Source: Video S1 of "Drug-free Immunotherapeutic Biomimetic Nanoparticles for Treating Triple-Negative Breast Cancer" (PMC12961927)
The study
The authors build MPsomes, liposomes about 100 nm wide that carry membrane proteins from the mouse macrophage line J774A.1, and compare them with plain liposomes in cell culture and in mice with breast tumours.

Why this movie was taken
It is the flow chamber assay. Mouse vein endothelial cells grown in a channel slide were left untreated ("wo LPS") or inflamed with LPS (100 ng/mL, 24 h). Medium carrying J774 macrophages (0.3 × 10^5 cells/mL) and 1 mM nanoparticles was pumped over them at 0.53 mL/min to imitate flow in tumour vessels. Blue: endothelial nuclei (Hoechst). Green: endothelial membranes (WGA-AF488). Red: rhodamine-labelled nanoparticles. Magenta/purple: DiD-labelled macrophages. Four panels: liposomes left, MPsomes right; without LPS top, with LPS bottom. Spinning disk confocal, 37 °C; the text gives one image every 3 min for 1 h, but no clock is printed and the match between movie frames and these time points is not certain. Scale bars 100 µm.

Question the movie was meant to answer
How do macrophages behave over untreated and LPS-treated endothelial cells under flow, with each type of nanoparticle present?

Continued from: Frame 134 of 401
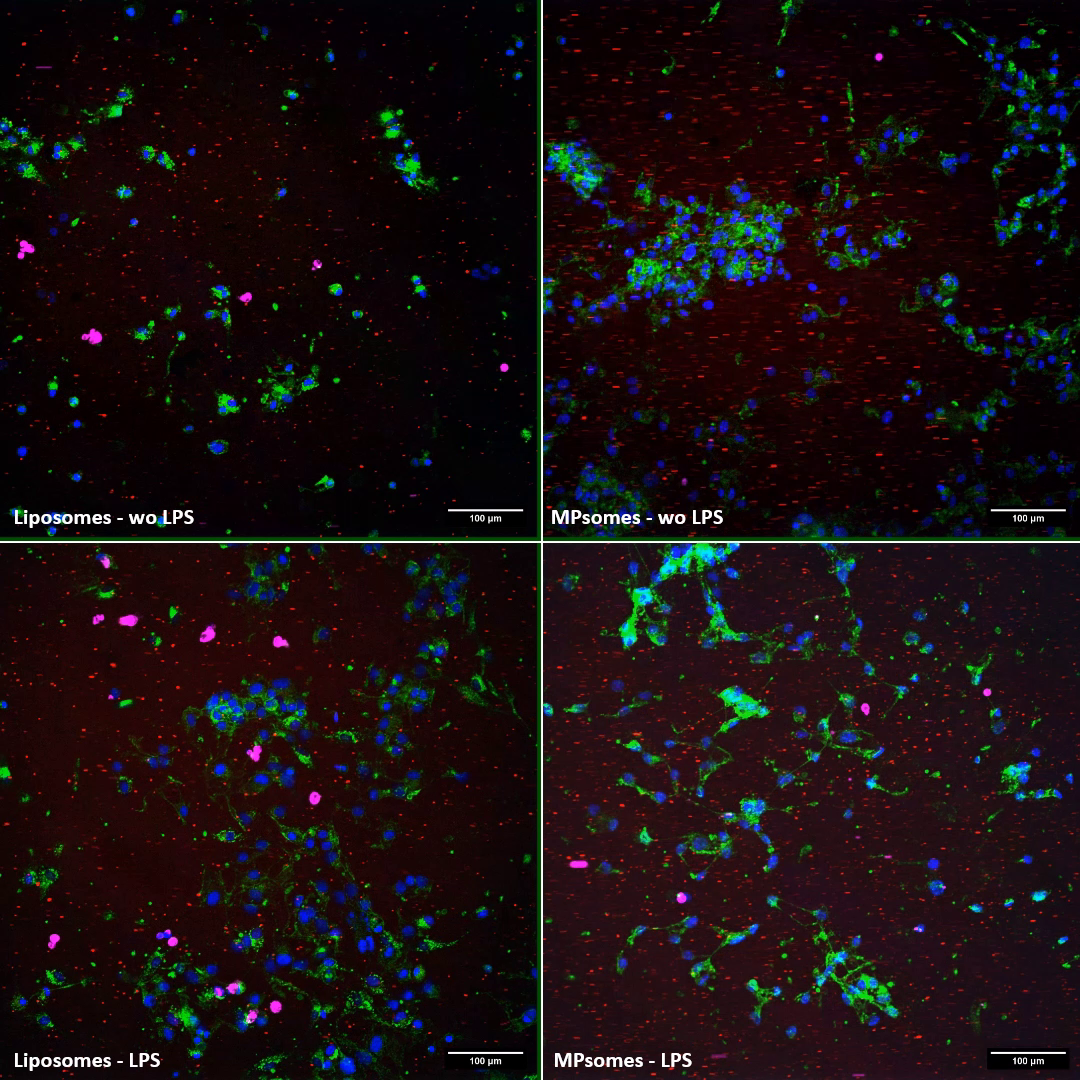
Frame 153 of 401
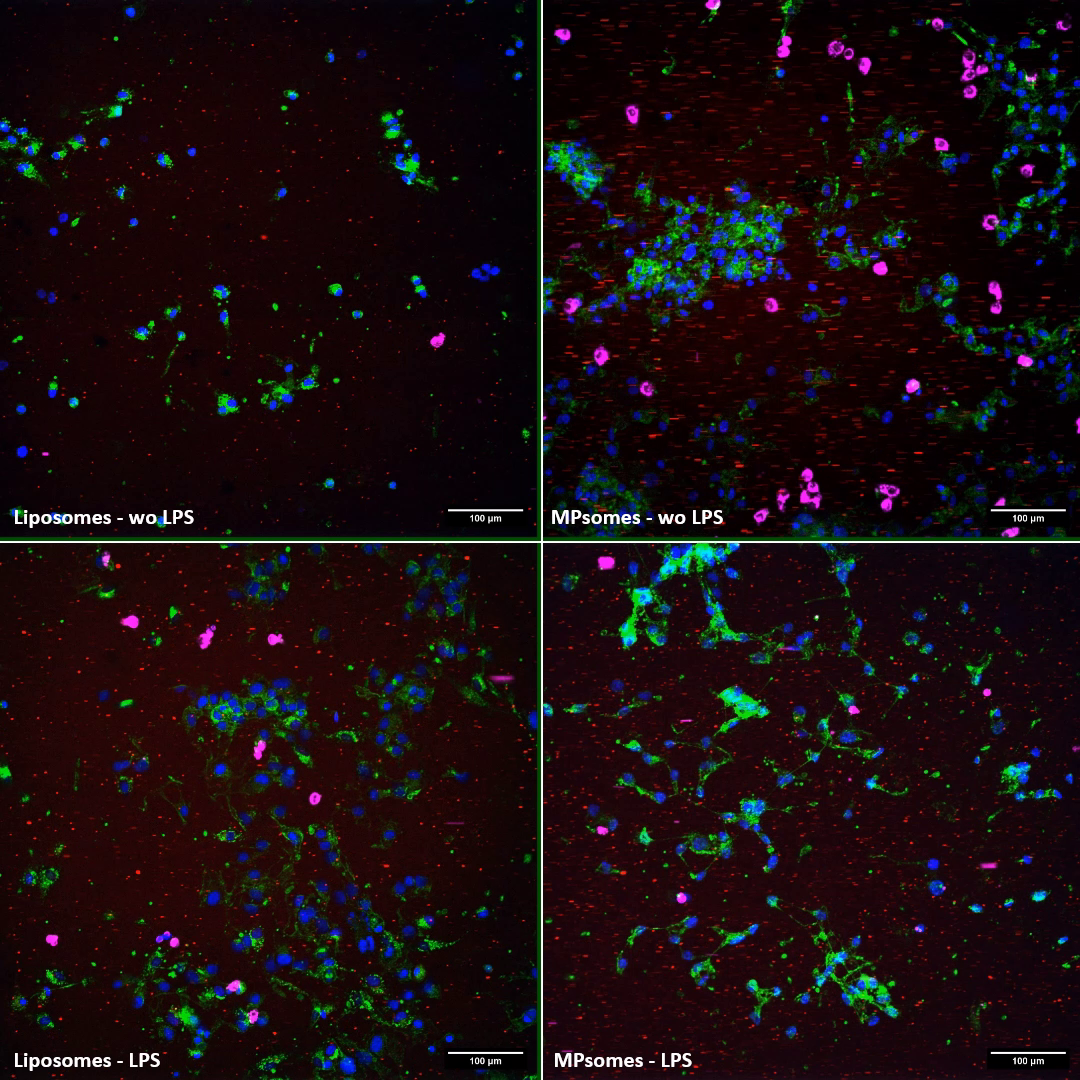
The apparent surge of macrophages over untreated endothelium with MPsomes is not a capture event in this channel. Its roughly thirty compact DiD-labelled cells repeat the crowd shown with liposomes at frame 115, turned by a quarter turn, with the same groups and spacing. They are therefore probably the same liposome-channel macrophages shown over the wrong endothelium. This explains why they ignore the large central island, and why nanoparticles beside them still form long dashes. The image says nothing about whether MPsomes permit capture, but it does show that DiD images can cross between channels.

The untreated liposome channel shows one clear macrophage and few traces of the others, and it also loses a few isolated endothelial cells.

With liposomes and LPS, about twelve macrophages hold and three or four are lost, so retention is strong but leaky. With MPsomes and LPS, two hold exactly; a third, about 15 µm along the flow axis from its old site, may have crawled, rolled or been replaced.

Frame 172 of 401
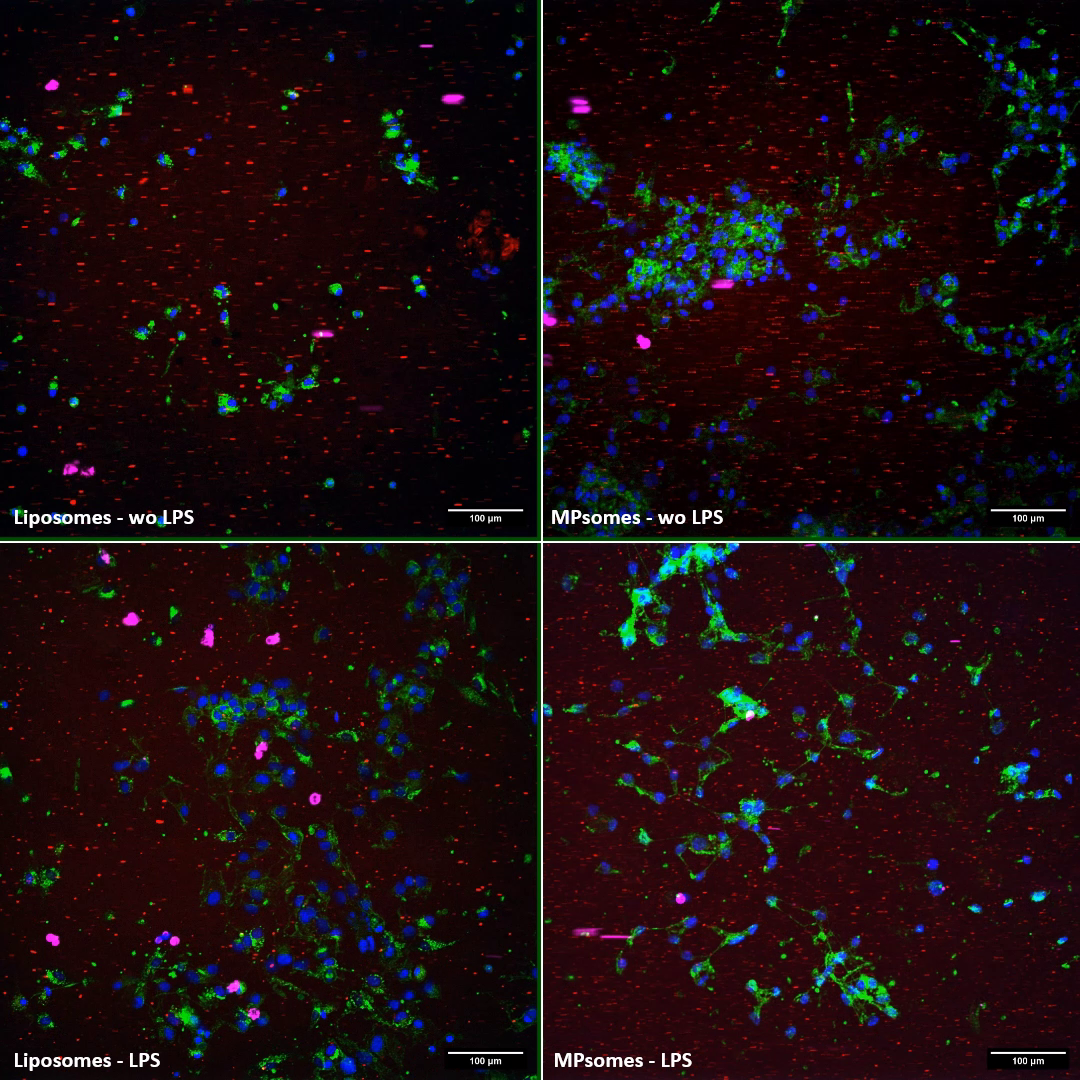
Macrophages in the untreated liposome channel leave traces that their DiD image misses. A pair of DiD-labelled cells sits exactly where a pair sat at frame 1, with the same outlines, although the images between showed the site empty. A granular rhodamine-bright patch about 70 µm wide fits inside the outline of the clump seen at frame 77, and a fainter spot lies where the clump's outlying cell was. The liposomes are therefore probably on or inside those clumped macrophages, and the clump may never have left. DiD and rhodamine images are evidently not all in time order here, so neither turnover nor release can be judged. Longer dashes suggest faster flow near the wall.

With MPsomes but no LPS, the crowd of the last image is absent, as expected if it belonged to the liposome channel. A few other macrophages pass or pause.

With liposomes and LPS, all twelve or so macrophages hold, some changing outline, which strengthens the case for firm, probably integrin-based anchorage. With MPsomes and LPS, only the macrophage in a gap remains; the one by the strand is lost, and another appears on an endothelial cluster. That weakens my suggestion that MPsomes spare holding, although these are very few cells.

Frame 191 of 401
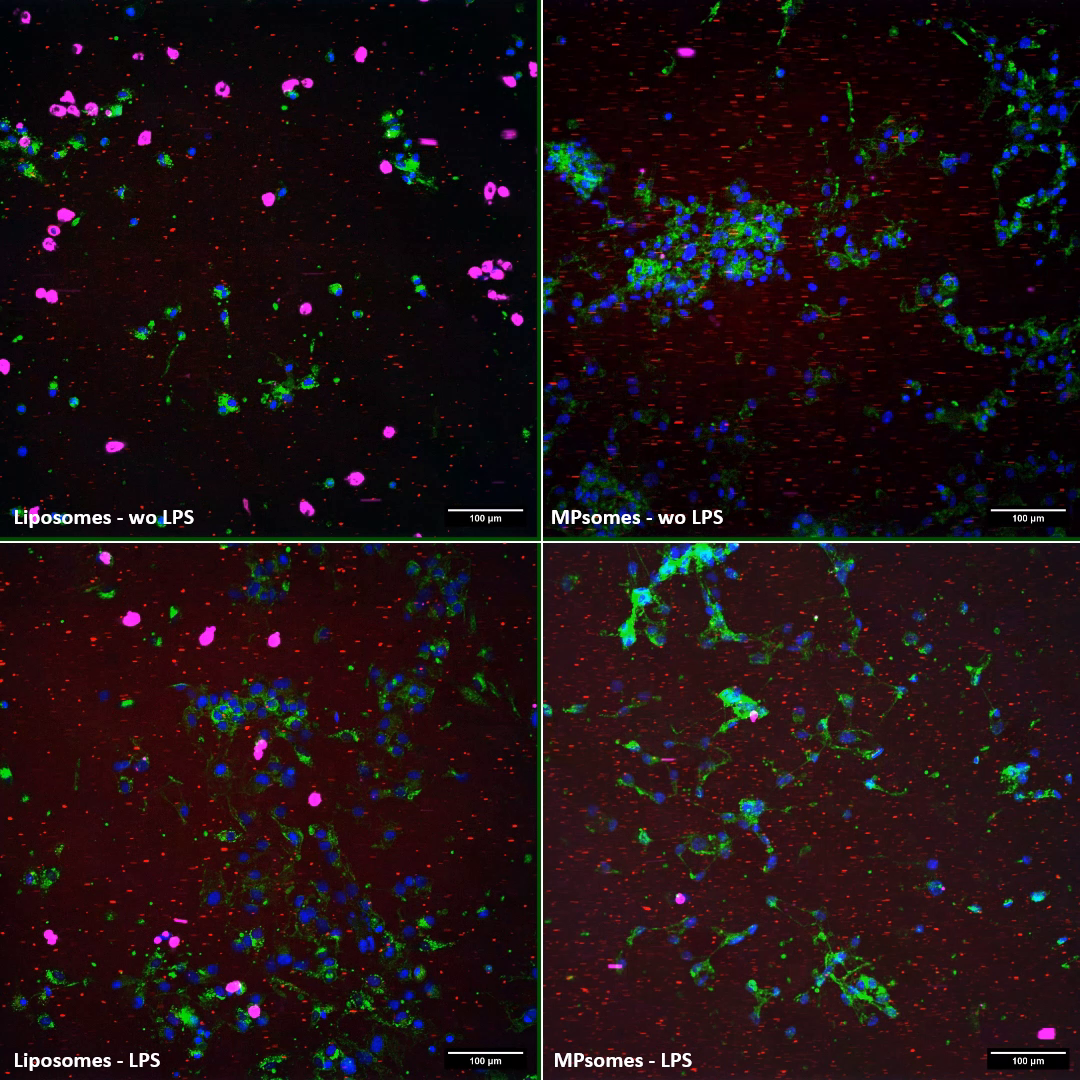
The crowd of macrophages over untreated endothelium with liposomes is the one seen at frame 115. About 27 of its 33 compact DiD-labelled cells lie within 10 µm of their former sites, again mostly on bare substrate, and the groups over dim Hoechst-labelled nuclei are in place. This is therefore one attached population, not a second pulse, and the images without it were probably out of step. If the two images are about 13 min apart, as their labels suggest, most of these macrophages stayed attached without LPS, although the timing of this channel is uncertain. The rhodamine-bright patch is not visible now, which may be another mismatch rather than its release.

Over LPS-treated endothelium with liposomes, all eleven or so macrophages hold, and one lobed cell has become more compact, consistent with anchored cells reshaping. With MPsomes and LPS, the gap macrophage and the one on the endothelial cluster both hold, so firm arrest remains possible there. With MPsomes alone, the few paused macrophages are absent and one streams past.

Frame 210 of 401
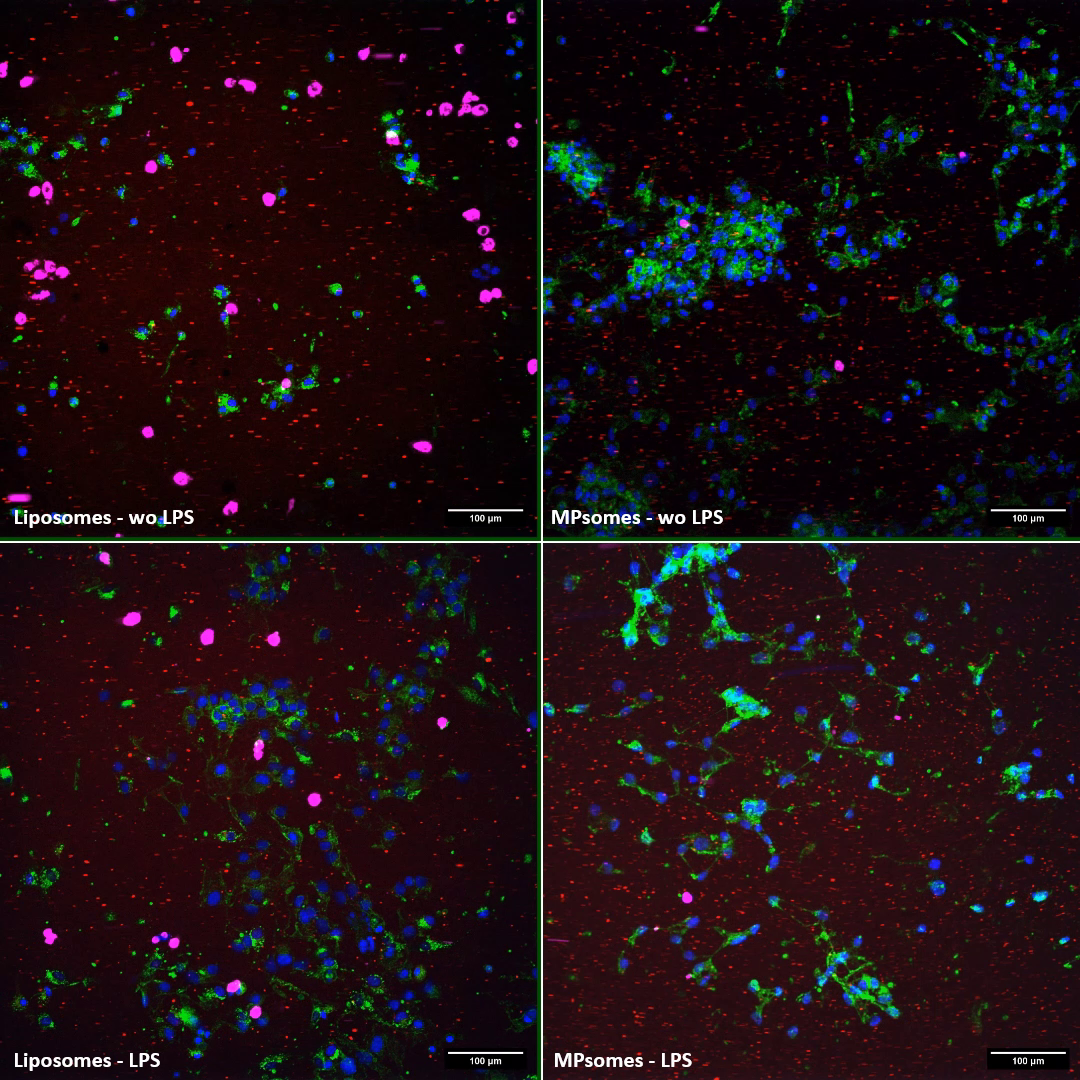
Most macrophages in the untreated liposome channel probably stayed attached. More than thirty DiD-labelled cells keep their shapes and spacing but appear as a left-right mirror image, while the endothelium keeps its orientation. Cells cannot rearrange like that, so the DiD channel was probably flipped in display. Dim Hoechst-labelled nuclei remain at the macrophages' previous sites, which are their likely true positions. LPS may not be needed for retention.

With liposomes and LPS, all eleven or so macrophages hold in normal orientation and one or two join, one near an endothelial cluster, so firm anchorage stands.

With MPsomes and LPS, the whole scene returns to an earlier state. The endothelial cells look as they did near frame 39, and the gap macrophage and two small DiD-labelled bodies sit where they did then. This image is therefore probably out of sequence, so the macrophage's apparent 10 µm step back and the loss of the one on the cluster are not events of this interval. Through frame 191 the gap macrophage had crept about 20 µm one way along the flow axis, passing over an endothelial nucleus, which suggests slow crawling. With MPsomes alone, shorter particle dashes suggest slower flow, and a few compact macrophages appear, one on the large endothelial island.

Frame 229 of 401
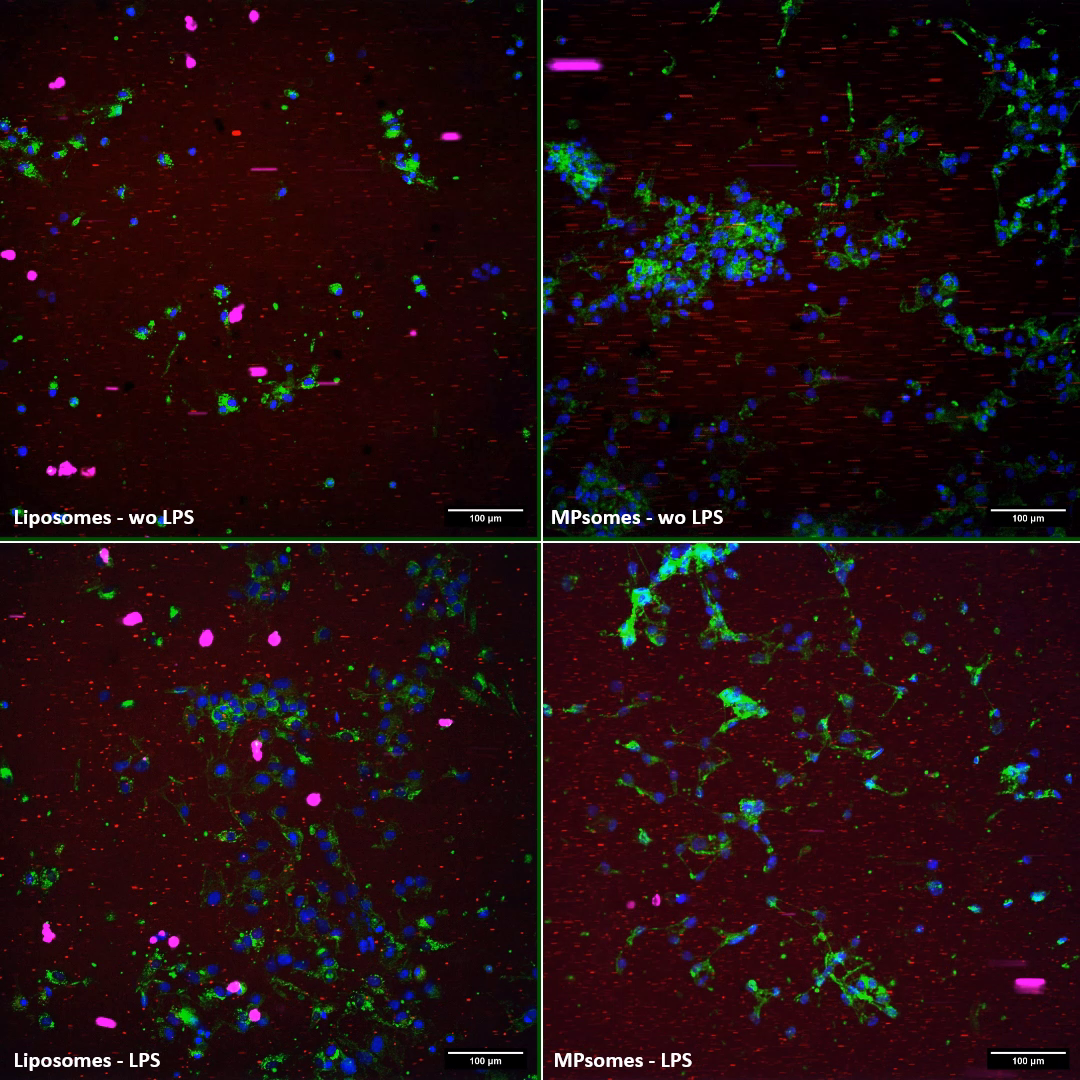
Inflamed endothelium again keeps its macrophages. With liposomes and LPS, all but one of the thirteen or so DiD-labelled macrophages hold, one flattening slightly while a short streak passes nearby. Repeated retention with small shape changes fits firm, probably integrin-based, anchorage.

In the untreated liposome channel, the crowd of thirty or more gives way to about ten scattered cells, a row of three and several streaks. The row and at least one other cell stand where cells stood at frame 20, so these are probably early, still attached macrophages seen again rather than newcomers. Two populations thus alternate in the DiD images of one channel, which points to images from different times or fields, not to repeated release. The dim Hoechst-labelled nuclei persist without DiD, as they would if macrophages stayed while the DiD image changed.

With MPsomes and LPS, the long-held gap macrophage is gone and two small DiD-labelled bodies appear nearby, about 30 and 65 µm further along the direction in which it had been creeping. One could be the same cell, moved on and now smaller, or they may be newcomers. The nucleus it had crossed remains, so it had crawled over an endothelial cell rather than bare substrate. With MPsomes alone, longer dashes suggest faster flow, and all the paused macrophages are absent, perhaps sheared off.

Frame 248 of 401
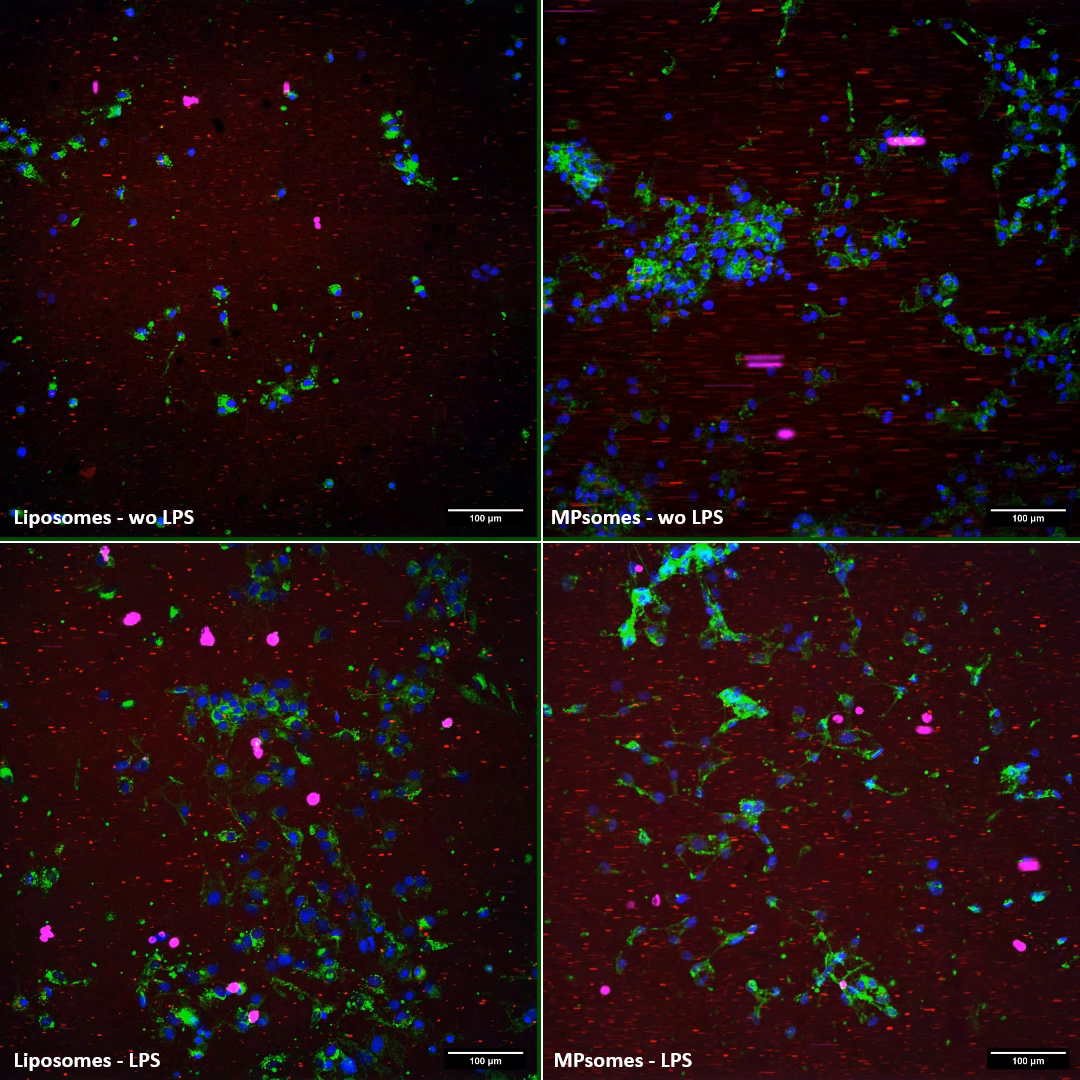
Inflamed endothelium exposed to MPsomes now catches macrophages in a small burst: about eight compact DiD-labelled cells appear in one step, in gaps, near strands and one on an endothelial cluster, while particle dashes lengthen only slightly. The two small DiD-labelled bodies from the last step hold their sites, so some attachment lasts here. MPsomes clearly do not block capture on LPS-treated cells; whether these newcomers resist shear is the next test. The small bodies may be small macrophages or fragments.

With liposomes and LPS, all thirteen or so macrophages hold again. One becomes more lobed and another's outline changes, fitting anchored cells that remodel; only a short-streaked cell leaves.

Without LPS, the liposome channel shows four other DiD-labelled cells and none of the last ones. Yet a rhodamine-bright patch has the curved outline of one cell of the row of three, and a dark, particle-free spot marks its larger neighbour. Those macrophages are therefore probably still attached, one with liposomes on or inside it, and the DiD image is mismatched. With MPsomes, long dashes and smeared macrophages indicate continuing flow, and one compact cell pauses.

